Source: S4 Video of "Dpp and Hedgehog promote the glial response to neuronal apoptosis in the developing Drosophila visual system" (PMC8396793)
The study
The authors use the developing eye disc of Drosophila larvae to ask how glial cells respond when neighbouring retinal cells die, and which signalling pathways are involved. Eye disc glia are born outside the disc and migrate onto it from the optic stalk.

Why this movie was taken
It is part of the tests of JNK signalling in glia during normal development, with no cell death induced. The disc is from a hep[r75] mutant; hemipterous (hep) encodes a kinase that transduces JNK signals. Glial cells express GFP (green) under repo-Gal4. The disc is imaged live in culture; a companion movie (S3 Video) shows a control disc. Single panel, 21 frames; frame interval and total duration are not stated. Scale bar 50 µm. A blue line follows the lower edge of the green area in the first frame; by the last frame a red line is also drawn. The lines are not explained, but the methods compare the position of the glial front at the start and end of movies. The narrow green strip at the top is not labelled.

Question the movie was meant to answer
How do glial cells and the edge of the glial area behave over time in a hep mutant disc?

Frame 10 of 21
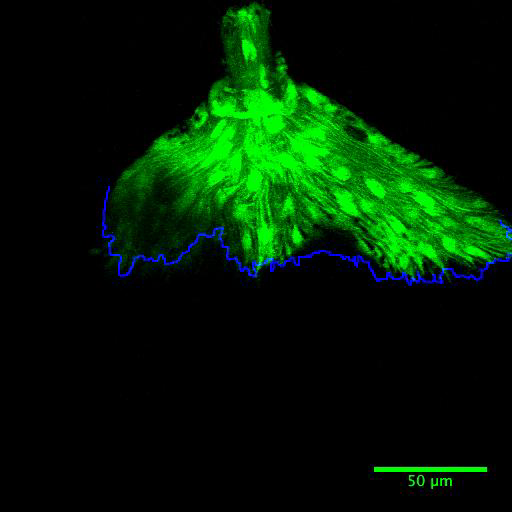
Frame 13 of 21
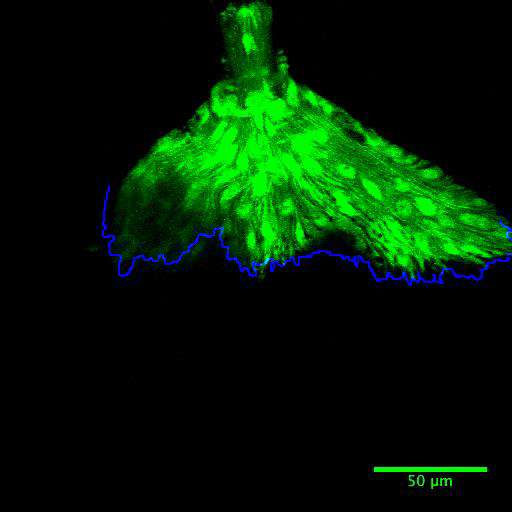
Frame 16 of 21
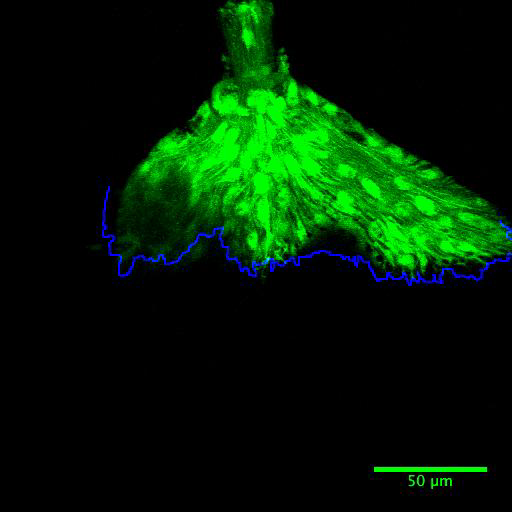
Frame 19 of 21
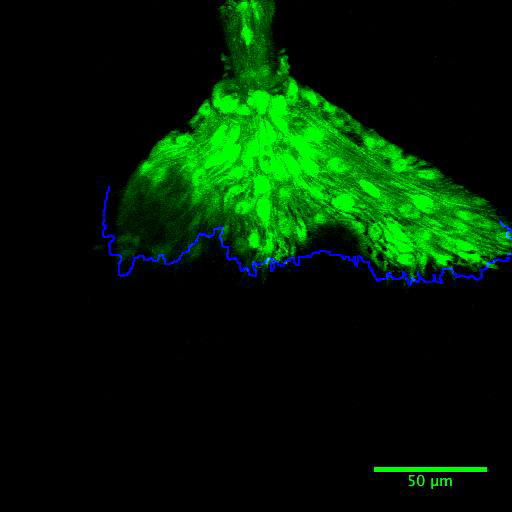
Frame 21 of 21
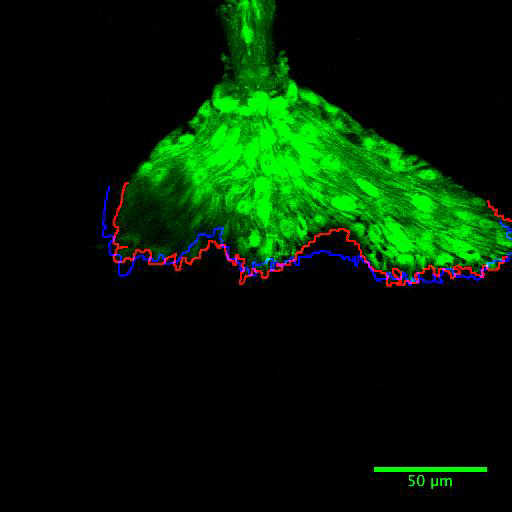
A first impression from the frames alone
One glial cell body travels stalkward along its fibre track while a tail stays at the front. Seen: a cell body near the central tips lengthens and shifts about 8–9 µm toward the stalk, nearly all by frame 15. The cell beside it barely moves, and a bright tail still reaches the front. Disc tilt should move neighbours together. Known: wrapping glia nuclei travel up and down axons in cultured eye discs. Inference: the nucleus moves inside a process that stays anchored, so cell body position and territory edge are uncoupled in this hep mutant.

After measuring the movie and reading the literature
Glial cell body slides backwards along its fibre
In one cultured fly eye disc lacking the JNK-pathway kinase hep, one bright glial body appears to shift about 11 µm back toward the optic stalk while the glial edge ahead of it mostly stays put; this resembles the known back-and-forth travel of wrapping-glia nuclei, but two overlapping cells are not ruled out.

Two things cannot be tested here: whether the moving body is one cell (no z-stack or sparse label), and whether hep matters (no trackable control).

Glia of the fly eye disc enter from the optic stalk and move toward the furrow; some become wrapping glia lying along photoreceptor axons. The reader saw one cell body in a hep mutant disc travel back toward the stalk while its tail stayed at the front.

A backward shift is visible. A bright body near the tips of the central bundle sits still from frame 7 to 11, then lengthens and shifts stalkward. Its bright section moves from y 226-239 in frame 12 to 208-227 in frame 15 and 199-217 in frame 21, about 11 µm; direct matching gives 11.9 µm. Of six bodies tracked, this one clearly moves, a second probably does (8 µm, stepwise tracking only; direct matching lost it), and four move 5 px or less. Whole-disc drift is excluded.

Several measurements do not fit one moving body. A stepwise tracker stayed on the shaft (-5 px) and the mass centre moved only 5 µm. A fade between early and late images fits the bundle profile better than a rigid shift in six of six frames. The second body shifts at the same time, and a blob stays behind near the tips. So two cells exchanged in one optical section remain a serious rival, about 33%. Against it, the upper edge advances over several frames, and in frame 15 the body lies where a fade does not predict it. I favour one moving body at about 55%.

The tail is less certain. The glial edge is fixed at two brightness thresholds but recedes 3-4 µm at a third, and after frame 17 the link between body and tip dims. Which cell owns the strand is untested.

If real, it is ordinary. Most wrapping-glia nuclei move posteriorly in cultured discs, and the nucleus moves up and down in the cell as membrane extends toward the stalk. The paper's control wrapping-glia movie looks similar by eye, one of four movies opened. Wrapping-glia identity is inferred, since repo-Gal4 labels all glia.

The paper says most hep glia stay put and a few advance. S11 Fig plots negative speeds as individual cells, but Methods measured points on the glial front. A body sliding behind a fixed edge would be missed: edge position is not cell-body position. What is left as new is one instance in one hep disc. Sparse nuclear and membrane labels, z-stacks and matched controls would decide.

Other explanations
1) Two overlapping cells exchanged in one optical section by a small focus or tilt change, about 33%. For: fade fits better in 6 of 6 frames (f15 rms 20.7 vs 23.3; f16 15.4 vs 25.4), synchronous shift of a second body at f14-17, residual blob at (268,245). Against: advancing upper edge and intermediate f15 position; 4 of 6 bodies stay in place and in view.
2) Whole-cell retreat with partial withdrawal of its front process, about 10%. For: threshold-40 tip recedes 3-4 µm. Against: thresholds 20 and 80 do not move, though other cells' processes could hide a withdrawal.
3) Drift or shrinkage of the whole disc, about 2%: excluded as sole cause by the neighbours and stalk.
A separate question, not scored: whether loss of hep causes the movement. Untested; the same direction is reported outside this mutant.

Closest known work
Nearest: PMC6107658 (passages opened): live cultured eye disc, wrapping glia extend membrane posteriorly toward the optic stalk 'with its nucleus move up and down in the cell'. Same behaviour, nucleus moving within an extended cell; no hep mutant.
PMC5042436 (passages opened): cultured discs, most Repo+ nuclei go anterior but some backwards; most MZ97+ wrapping-glia nuclei go posterior; nuclei migrate up and down along axons. Same direction and probably same cell type; nuclear label, no hep mutant.
PMC8396793 (source, opened): glial front in hep[r75]; body position not analysed.
PMC7595039, PMC5360344: search results only, not opened.
Left as new: only that such a shift can be seen in one hep[r75] disc.

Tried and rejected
Automated blob survey of hep vs control: more tracks back >10 px in hep (12% of 75 vs 4% of 70), rejected because the central body is not among the listed backward tracks (failed positive control), the control is saturated and scales differ. Stepwise template tracking of the central body (-5 px) locked onto the shaft as the body lengthened; kept as evidence against. Mass centre along the ridge (5 µm) mixes body, shaft and residual blob. 2D fade test not decisive: residuals 18-29 against 12-20 in a control region.

